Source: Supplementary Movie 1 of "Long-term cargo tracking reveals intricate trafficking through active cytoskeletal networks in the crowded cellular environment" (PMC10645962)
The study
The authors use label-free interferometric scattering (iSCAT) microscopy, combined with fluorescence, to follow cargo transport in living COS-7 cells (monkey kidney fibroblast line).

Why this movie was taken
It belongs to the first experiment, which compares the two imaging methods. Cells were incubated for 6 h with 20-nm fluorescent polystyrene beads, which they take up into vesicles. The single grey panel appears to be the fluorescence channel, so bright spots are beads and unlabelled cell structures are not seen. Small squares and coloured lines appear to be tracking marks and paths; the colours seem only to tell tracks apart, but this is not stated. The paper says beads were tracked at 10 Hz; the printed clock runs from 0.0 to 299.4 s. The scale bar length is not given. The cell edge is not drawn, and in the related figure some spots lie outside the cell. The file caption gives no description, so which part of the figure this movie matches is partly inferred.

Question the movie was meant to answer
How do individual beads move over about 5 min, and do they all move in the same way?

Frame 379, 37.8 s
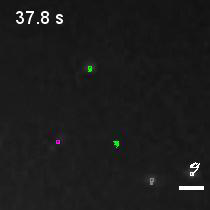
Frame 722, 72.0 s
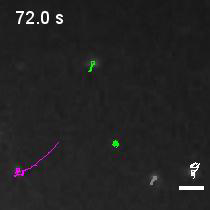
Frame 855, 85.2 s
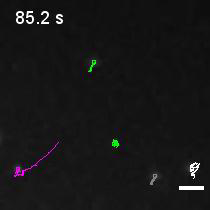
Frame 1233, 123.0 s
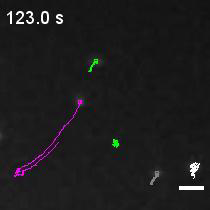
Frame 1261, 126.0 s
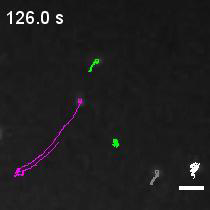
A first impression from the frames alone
Two inward passes, about two minutes apart, repeat the same sequence: a very fast burst, then a disturbance at nearly the same spot. Seen: both of the fastest displacements (25.8-26.4 s and 151.8-152.4 s) go the same way and cover overlapping or adjoining parts of one stretch, starting within about a bar of each other. On pass one the vesicle is then held and steps back. On pass two it makes the sharp sidestep. The hold/back-step and the kink lie within roughly 0.2-0.3 bar of each other in the field. The notes treat these events separately. Inference: the route may contain a persistent local structure, such as a gap or bent filament that releases cargo suddenly, followed by a crossing or organelle that catches it. This would be a site property, not random motor behaviour. Limits: only two passes, both bursts coincide with track restarts, and the agreement is in field coordinates while neighbouring beads creep.

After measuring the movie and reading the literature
Vesicle's repeated jump-then-snag: fixed site not shown
On 2 of 2 trips down one route a vesicle made its fastest jump and was disturbed further on, but the two trips used different strands, and the places match well only if the slow creep of the neighbouring beads is ignored, so a fixed trouble spot is not shown.

The deciding tests, raw 10 Hz frames and the matching iSCAT image, could not be run: every sixth frame was decoded and the movie is fluorescence only. What follows concerns one vesicle and two passes.

The jumps are seen on 2 of 2 passes. The bead's own light moves from (111,80) to (88,106) px at 25.8-26.4 s; boxes show (96,86) to (78,104) at 151.8-152.4 s. At 2.36 and 1.70 um/s they are the two fastest steps; the next is 1.0. Reference beads did not jump. Both coincide with track restarts, so dropped frames remain possible. Both go toward the cell edge, not inward.

What follows is not the same sequence. Pass one waits about 3 s at (77,116), runs on to (73.5,123) and steps back. Pass two turns at (74,125) without stopping.

Whether the places agree depends on the reference frame. In field coordinates reversal and kink agree to 0.08 bar, hold and kink to 0.38, burst starts to 0.69. A match this good arises by chance in only 2-6% of placements, which goes against my reading. But the upper and grey beads crept about 12 px nearly along the route between passes. Corrected for either, all four pairs are worse: reversal-kink 0.51-0.56, hold-kink 0.84-0.89, burst starts 1.14 bar, and the chance rate is 26-49%. The faint central spot barely moved, so I cannot say whether a structure would creep or stay.

The paper's own map helps partly. Supplementary Fig. 6g lays what looks like this path over iSCAT traffic. The bursts lie on two separate strands, matching my 0.35 bar sideways gap; this argues against one defect causing both. The strands meet near the disturbances, so a junction is plausible there, but no distinct traffic hot spot marks it, and the map pools 50,000 frames.

My best reading is ordinary stop-and-go transport on neighbouring strands (about 65%); a junction that disturbed both passes is a live rival (about 20%). The cause of the jumps is untested. The source paper plots the path (Fig. 1g) without, in the passages read, discussing the bursts. It reports a clearer persistent site: another cargo halting twice at one visible organelle (Fig. 4, Movies 8 and 10). Pausing, reversing and switching at microtubule crossings are established. Nothing new about the cell is shown; only the pairing on two passes is undescribed, and it is unproven.

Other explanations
1. A persistent crossing or junction near (74,124) px, fixed in the field, that disturbed both passes (about 20%). For: reversal-kink 0.08 bar, 2-6% joint chance; strands meet about there in Supplementary Fig. 6g (read by eye). Against: creep of the measured beads moves it to 0.51 bar; no distinct traffic hot spot is seen there in 6g; no stop on pass 2; the body-ward pass at 271-295 s made no qualifying pause, 1 of 1, but it ran about 0.4 bar to the side so this is weak.
2. The same site also causing the bursts (about 5%): separate strands and burst starts 0.69-1.15 bar apart.
3. Recording or linking artefact inflating the bursts (about 8%). For: 2 of 2 on restarts; only a faint smear in frame 265. Against: halo found at the new place afterwards, no reference-bead jump, regular clock in the frames viewed.
4. Elastic release of a bent filament: untested here, about 2%.

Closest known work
Nearest, opened: PMC10645962 (source): one cargo stopping twice at one visible organelle, and pauses at intersections. Differs: obstacle seen, no preceding burst, other cargo.
Opened in part: PMC5482975: endolysosomes pass, pause (about 6 s), switch or reverse at microtubule intersections, with off-axis shifts. Same behaviours; differs in imaging the microtubules; the passages read do not report one vesicle repeating a burst then a disturbance.
Abstract only: PMC10662051 and PMC12937800, runs, pauses and reversals from motors alone, and pauses as active states; PMC8774281, heavy-tailed run and flight lengths in lysosomes.
Left as new: only the unproven pairing of burst and disturbance on two passes of one vesicle.

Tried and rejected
Box-template tracking locked onto the trail on the first track; replaced by halo tracking. The segment from 37.8 to 69 s locked onto the trail at (57,143) and was not used. Frame 1519 halo was unreliable, so the box was used. The central spot is too faint (halo about 5 versus 15 grey levels) to serve as a firm fixed reference. My first, single-pair chance rates (64% within 0.38 bar, 25% for bursts) understated the field-frame match; the joint test replaces them. The automatic pause threshold misses the kink and slow stretch, so the null uses a hand list chosen after seeing the data. Searches for recoil and velocity bursts found nothing closer.

